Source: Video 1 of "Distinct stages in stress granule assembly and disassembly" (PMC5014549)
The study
The authors use live imaging, cell lysates and super-resolution microscopy in human cells and yeast to study stress granules, RNA-protein bodies without a membrane that are linked to limited translation initiation. They ask how these bodies are built and taken apart.

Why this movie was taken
It is part of the basic time course under stress. Human osteosarcoma U-2 OS cells expressing GFP-G3BP1 (green; G3BP1 is a protein used as a stress granule marker) were exposed to sodium arsenite (NaAsO2, 0.5 mM), a chemical stress. Single panel, one green channel, spinning disk confocal, 100X objective. Images were taken every 20 s for 20 min; the clock printed top left is in whole minutes, reading 0 min in the first frame and 19 min in the last usable one. Whether 0 min is exactly the moment arsenite was added is not stated. Scale bar 5 µm.

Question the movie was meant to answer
Does the distribution of GFP-G3BP1 in the cells change during arsenite exposure, and if so when, where and in what way?

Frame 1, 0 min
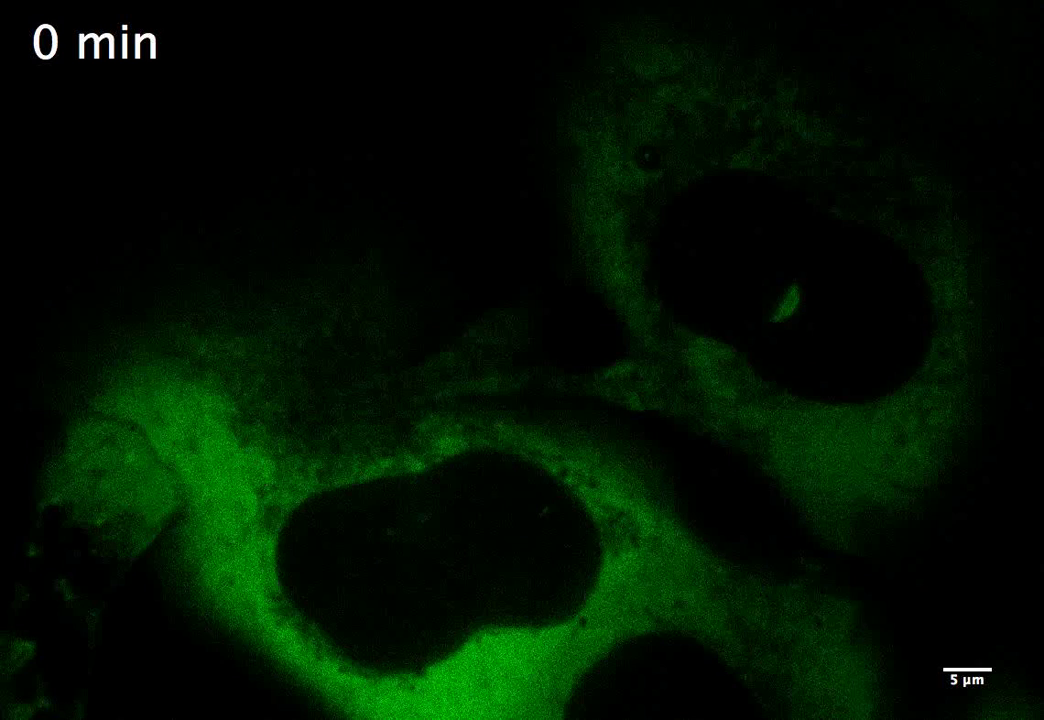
These U-2 OS cells still keep GFP-G3BP1 dispersed through the cytoplasm, as expected of cells that have not yet assembled stress granules. G3BP1 is an RNA-binding protein; in unstressed cells most mRNAs are occupied by ribosomes, and G3BP1 stays largely soluble. From other work, arsenite causes oxidative and proteotoxic stress that activates the kinase HRI, which phosphorylates eIF2α and limits initiation. Ribosomes then run off, and the exposed mRNAs offer G3BP1 many binding partners, so RNA and protein can condense together. The movie tests whether and when this soluble pool redistributes.

Here the reporter fills the cytoplasm of both main cells without discrete bright granules, and the large nuclei exclude it almost completely. The small patch within the upper cell's nuclear outline is probably cytoplasm in a fold of the nuclear envelope, since it is elongated and single, though one plane cannot prove that. Fine dark gaps around the nuclei probably mark mitochondria and vesicles that displace cytosol. The lower cell is brighter than its neighbour, perhaps from higher expression or greater thickness in this plane; if expression differs, the cells could also differ in how readily they condense. Translation itself is not reported, and arsenite may already be present.

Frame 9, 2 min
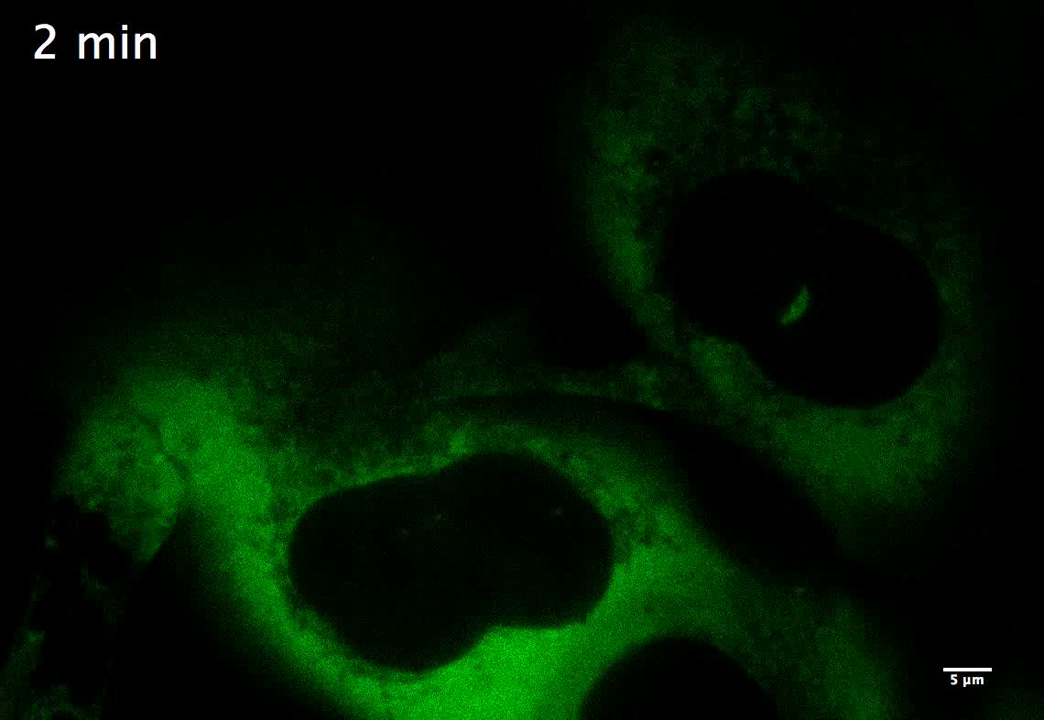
Both cells still hold GFP-G3BP1 in its dispersed state at 2 min, with no granule that appears and persists. A lag is expected if arsenite has only just arrived: the stress must first activate HRI and build up phosphorylated eIF2α, and ribosomes already on mRNAs then need roughly another minute or two to finish an average reading frame. Enough ribosome-free mRNA to drive condensation has therefore probably not accumulated, though the movie shows neither step, and clusters too small to resolve could already exist.

The brighter flecks beside the lower cell's nucleus change from one moment to the next without growing, so they are more likely cytosol squeezed between moving organelles than early granules. The patch within the upper nucleus keeps its elongated form and travels with the nucleus as the whole field shifts slightly, which fits a cytoplasm-filled fold of the envelope. The brighter lower cell shows no head start in condensing.

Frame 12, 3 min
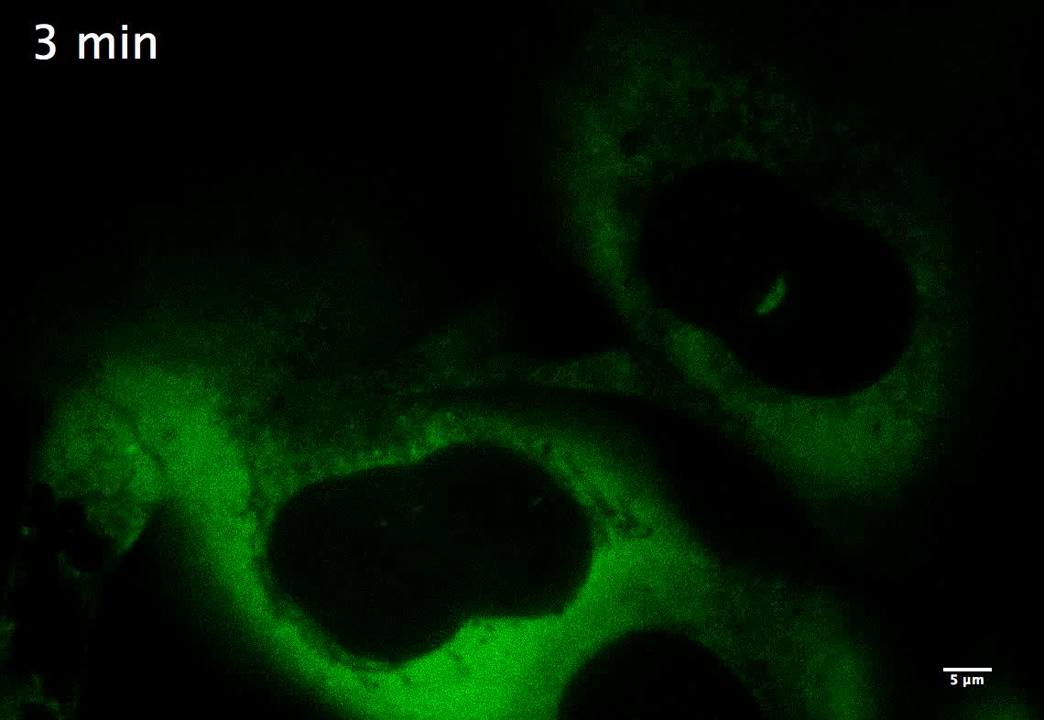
Both main cells still keep GFP-G3BP1 soluble in the cytoplasm at 3 min, so the stress response has not yet produced resolvable condensates. Any rise in ribosome-free mRNA is probably still below what G3BP1 needs to build large assemblies, although the reporter cannot show how far translation has fallen. The lower cell remains brighter than its neighbour but is no closer to forming granules, so more reporter, if that is the reason, has not been enough on its own.

Thread-like gaps beside the lower nucleus have become clearer. They are probably mitochondria excluding cytosol, revealed by their own movement or a slight focus change rather than by G3BP1 leaving these regions. A small bright fleck in the cell adjoining the lower one persists without clear growth. It could be a pocket of cytosol or a small pre-existing cluster, and only growth over the coming minutes would favour a granule.

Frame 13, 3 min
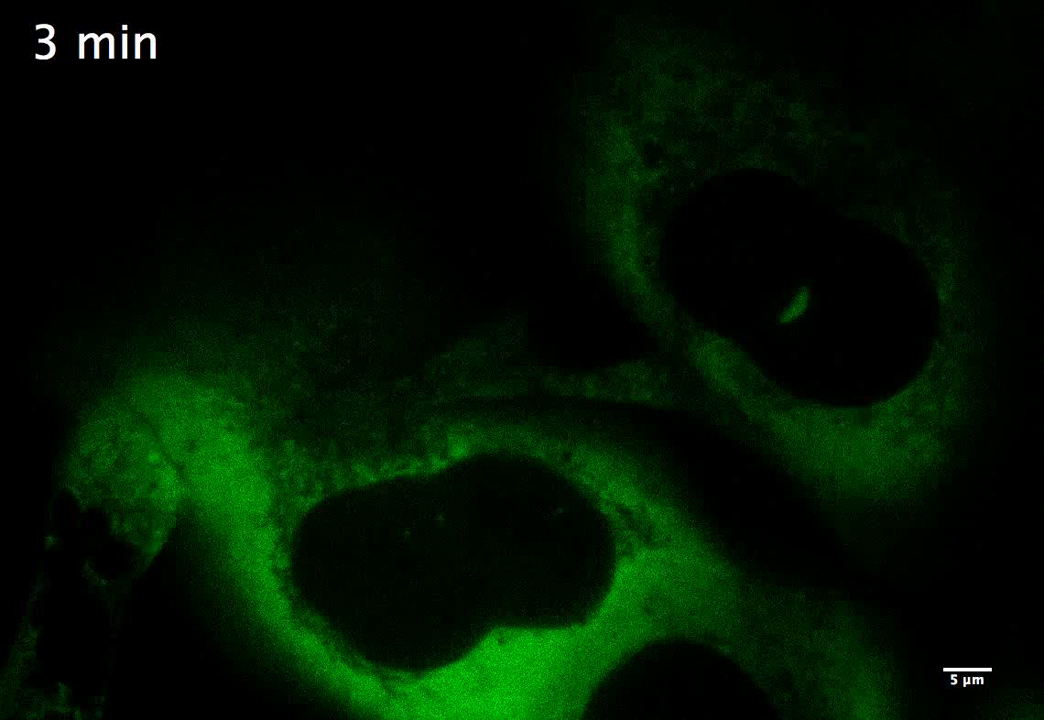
GFP-G3BP1 remains soluble in both main cells, so the lag before visible condensation continues. The lower cell's cytoplasm stays smooth where its signal is strongest, and the mottling along the upper side of its nucleus rearranges without leaving compact, growing bodies. This texture fits cytosol threading between moving organelles better than granule nucleation. The dark threads on the nucleus's other flank have also changed shape, as expected of mobile mitochondria or a slight focus change. Both cells shift together, so this is drift of the field, not migration.

The adjoining cell keeps its small fleck, still without convincing growth, so its identity stays open. A few faint dots within the lower nucleus persist and move with it. They are probably narrow cytoplasmic infoldings of the envelope, like the larger patch in the upper nucleus, though a little nuclear G3BP1 is possible. Stress granules are cytoplasmic, so these dots are not evidence of assembly.

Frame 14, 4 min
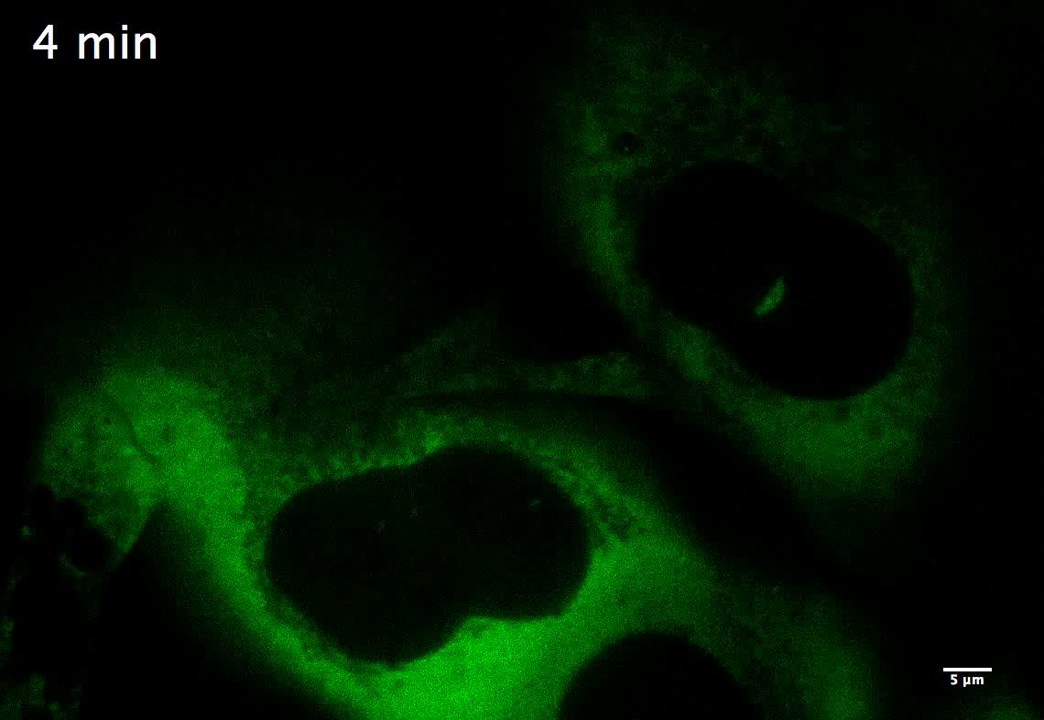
GFP-G3BP1 remains soluble in both main cells at 4 min, so the lag before visible condensation goes on. No compact body has appeared in the lower cell's brightest, smoothest cytoplasm, where a new granule should stand out well. The mottled rim along the upper side of its nucleus keeps the same coarse texture without sharpening into round bodies, again fitting cytosol packed between organelles. Ribosome run-off may be under way, but any RNA-protein clusters are still too small or too few to resolve.

In the rounded part of the adjoining cell, the compact fleck beside its border with the lower cell keeps its place and its contrast, while a fainter speck nearby fades into an even cytoplasm dotted with small dark gaps. A body that holds its site while its surroundings rearrange is more likely a real cluster or an organelle-associated pocket than passing cytosol, but it does not grow, so it gives no sign yet of arsenite-driven assembly. Beside the upper nucleus, a round structure now excludes the reporter more distinctly, probably a vesicle or lipid droplet coming into the plane.

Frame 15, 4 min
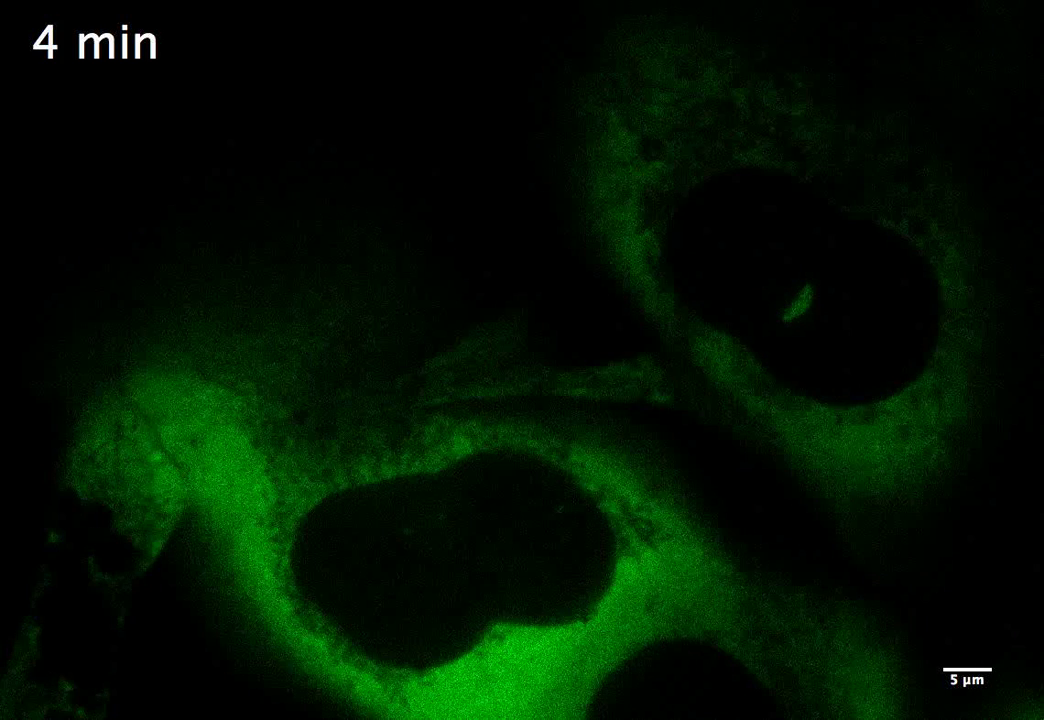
Both main cells still keep GFP-G3BP1 soluble at 4 min, so the lag continues. The lower cell's densest cytoplasm stays smooth, and the mottling along the upper side of its nucleus has softened rather than resolving into compact bodies, the opposite of what nucleating granules should do. Both nuclei have shifted together, which is field drift. The fold in the upper nucleus, the dots in the lower one and the vesicle-like gap have all become fainter, so a small focus change probably accounts for much of the altered texture.

The adjoining cell keeps its compact fleck near the border with the lower cell, slightly sharper than 20 s ago but at the same site it has held since the start. Because it was there from the first moments, it is probably a pre-existing cluster, or cytosol held against an organelle, rather than a granule called up by the stress. This cell is still a place to watch, but only clear growth or new points would show that assembly has begun.

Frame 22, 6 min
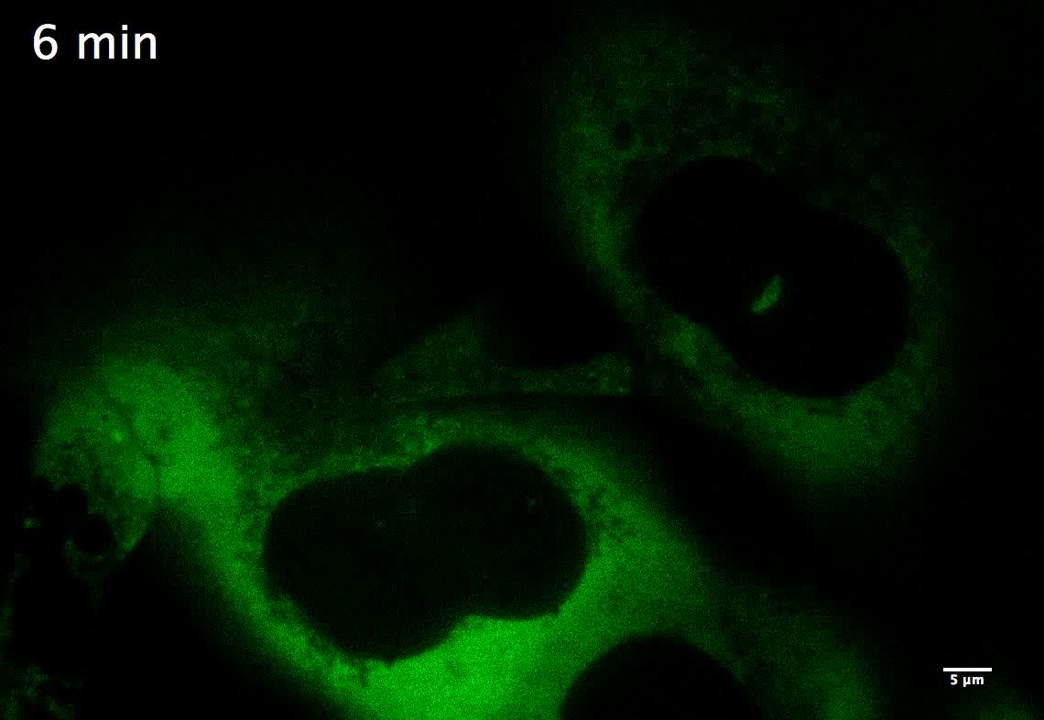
GFP-G3BP1 is still mostly soluble at 6 min, so both main cells remain in the lag before obvious granule assembly. The lower cell's densest cytoplasm gains no compact bright bodies, only a few small dark gaps, probably vesicles excluding cytosol. Along the upper side of its nucleus, the mottling turns grainier, but the grains rearrange without one persisting and growing. Clusters below the resolution limit could be forming there, but organelle movement and small focus changes explain the texture equally well.

The adjoining cell's fleck, beside its border with the lower cell, stays in place through these two minutes: it sharpens up to about 6 min, then dims abruptly and partly recovers. A body that persists but fluctuates like this is probably a small cluster moving in and out of the plane, and it gives no support to steady growth. Specks in the thin cytoplasmic strip between the main cells are still too faint to call. Dark threads flanking the lower nucleus now look more like separate dots. If these are mitochondria, oxidative stress might be fragmenting them, but threads tilting out of the plane would look similar.

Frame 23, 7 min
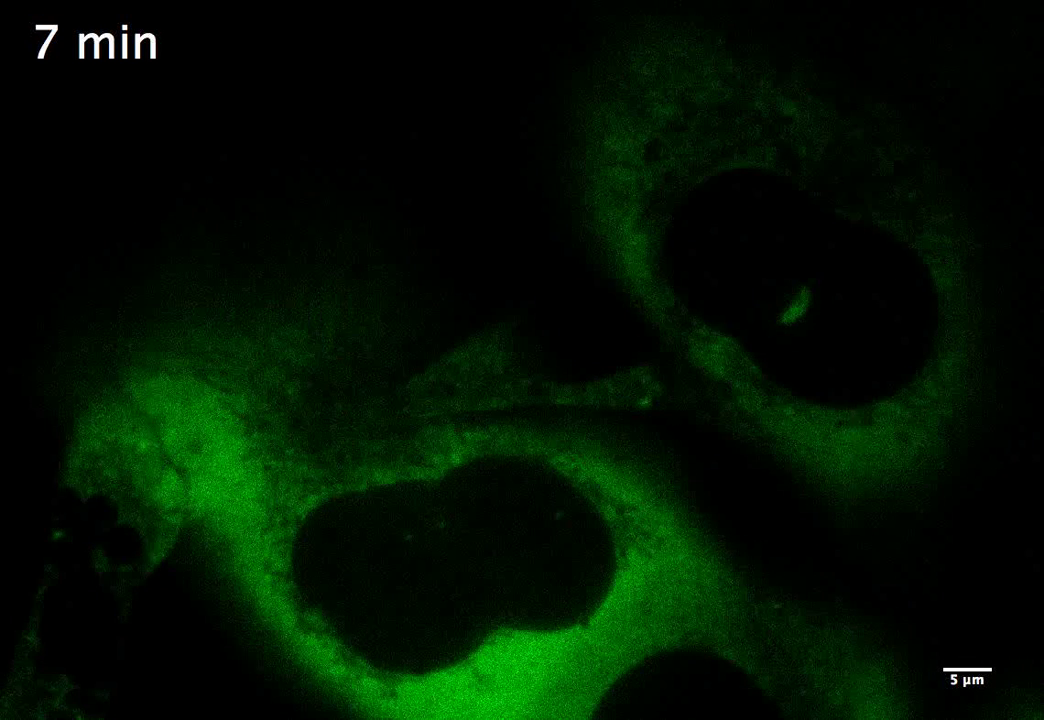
Most GFP-G3BP1 is still soluble at 7 min, but a new candidate for a small cluster now lies outside the densest cytoplasm. At the tip of the thin cytoplasmic strip between the main cells, a compact bright point stands out where there were only faint specks. The adjoining cell keeps the fleck it has had from the start near the border with the lower cell, and another dot stands out beside its large vacuole-like gaps. If the strip's point is a nascent granule, G3BP1 is probably joining ribosome-free mRNAs locally while the surrounding pool remains nearly full. Thin cytoplasm would also make small clusters easier to see, so its location need not mean assembly starts there. Persistence and growth are still needed to exclude cytosol pockets or a focus change.

The lower cell's brightest cytoplasm remains smooth, and the grains above its nucleus have blurred into broader patches, which again argues against granules there. Both nuclei shift together, so the displacement is drift.

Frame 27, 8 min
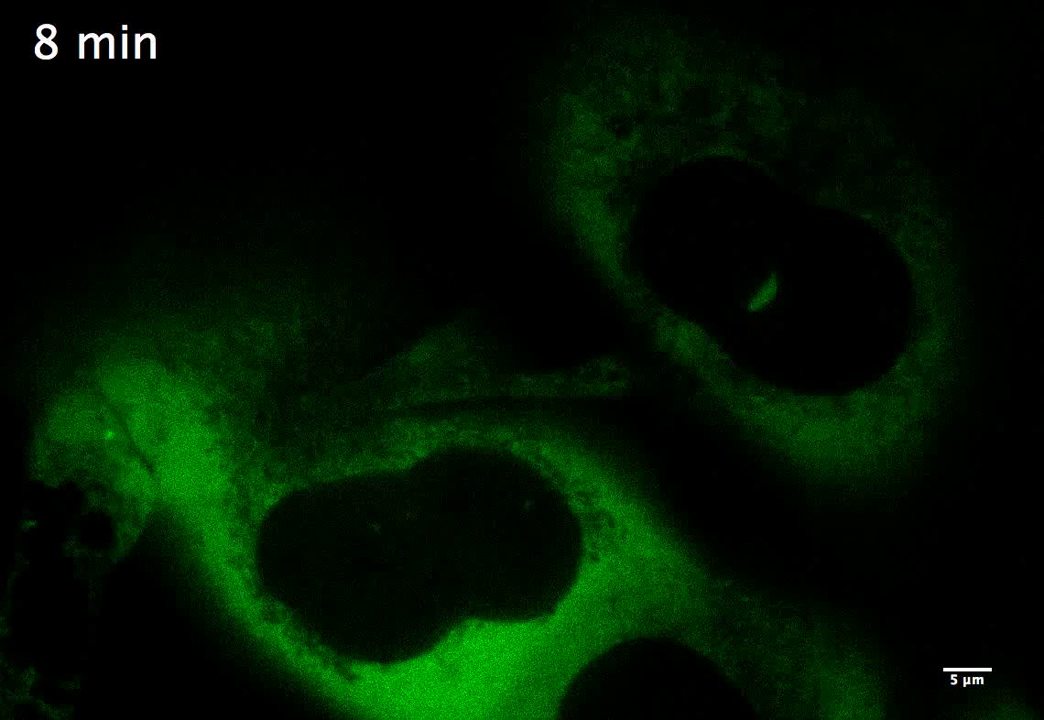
The adjoining cell keeps the most durable GFP-G3BP1 body in view, while both main cells keep the protein largely soluble. Its fleck near the lower cell's border has stayed at the same site, allowing for drift of the whole field, and is now a sharper, brighter point. Persistence makes passing cytosol unlikely, but the fleck was already there in the first frames and has brightened and dimmed before, so it is more likely a pre-existing cluster crossing the plane than a granule newly built under stress. The fold in the upper nucleus has also sharpened, so better focus may account for some of the gain.

The upper cell meanwhile draws away from the strip: the thin haze that bridged its margin to the strip's tip thins to a clear dark gap, and its nucleus moves slightly farther from the lower one. This is probably retraction of the upper cell's edge, perhaps a response to arsenite, although a focus change could contribute. The point at the strip's tip has faded, which weakens it as a granule. The lower cell's bright cytoplasm is still smooth.

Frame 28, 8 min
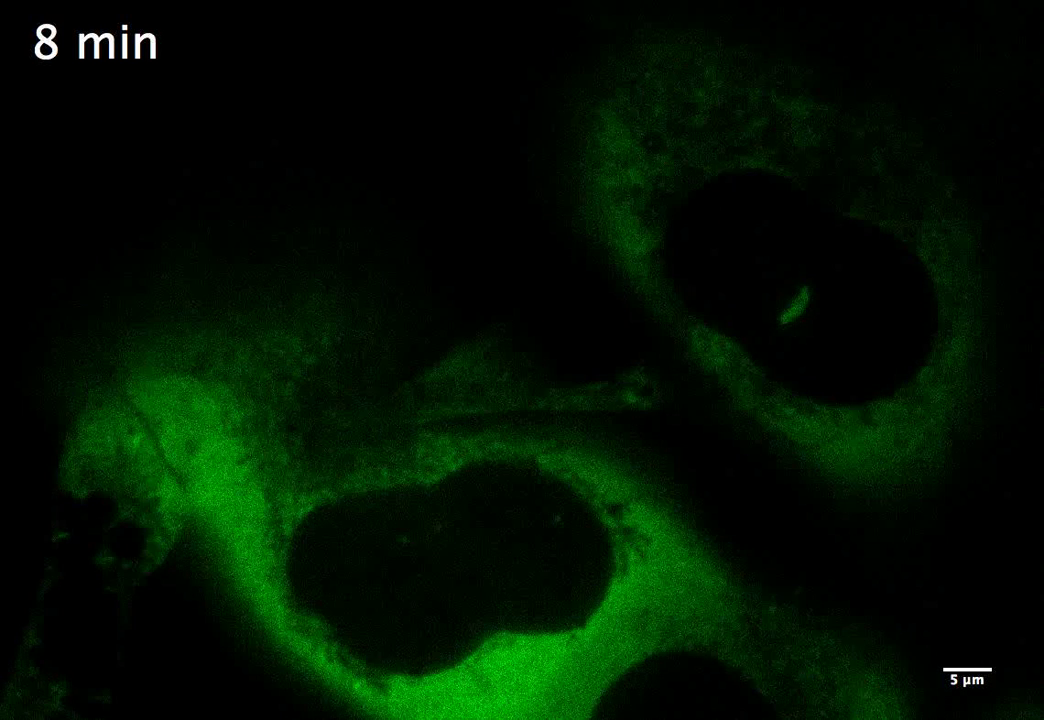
GFP-G3BP1 is still soluble in both main cells at 8 min, and the longest-lived bright body in view has dimmed again rather than grown. The adjoining cell's fleck near the lower cell's border is now a faint, drawn-out spot at almost the same site, after allowing for the drift that carries all the cells together. It has faded and recovered before, so a small cluster tipping out of the plane is more likely than one dissolving, but one optical section cannot separate these.

At the tip of the thin strip, the cytoplasm now outlines a small dark centre, so the bright points there were probably cytosol around a vesicle. A similar gap has become clearer beside the lower nucleus. The lower cell's densest cytoplasm stays smooth, so any ribosome-free mRNA released so far has probably not yet driven stable, resolvable condensation.

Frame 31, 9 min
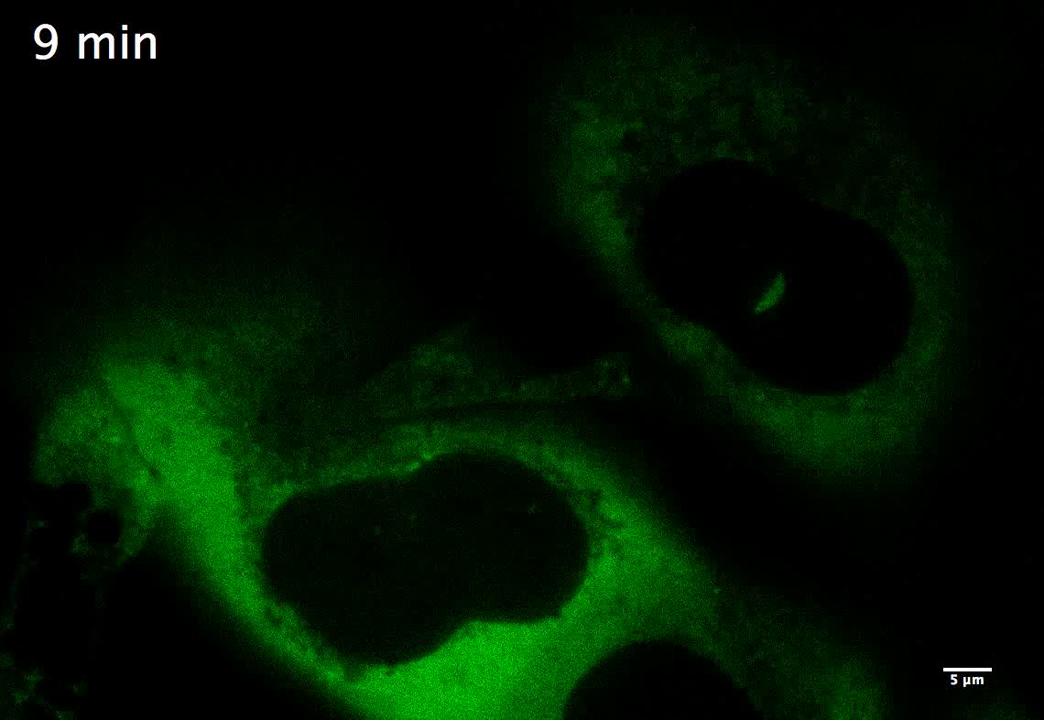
GFP-G3BP1 is still mostly soluble at 9 min, but the lower cell now has its first credible granule candidate, pressed against the notch in the upper side of its nucleus. The reporter there brightens over the last part of the interval into a short streak with one or two compact points, while the nuclear outline beside it barely changes. If these persist and grow, G3BP1 is probably beginning to condense with ribosome-free mRNA in the perinuclear cytoplasm. Cytosol squeezed into the notch, or a small focus change, could look similar, and earlier candidates in this movie did not last.

The thin strip between the main cells also looks grainier, with faint specks at its tip, and a small dot stands out in the dimmer cytoplasm on the lower cell's far flank. Several sites at once would fit scattered nucleation, but all are near the noise. The densest cytoplasm stays smooth, so little of the soluble pool can have been consumed. All the cells move together late in the interval, which is drift.

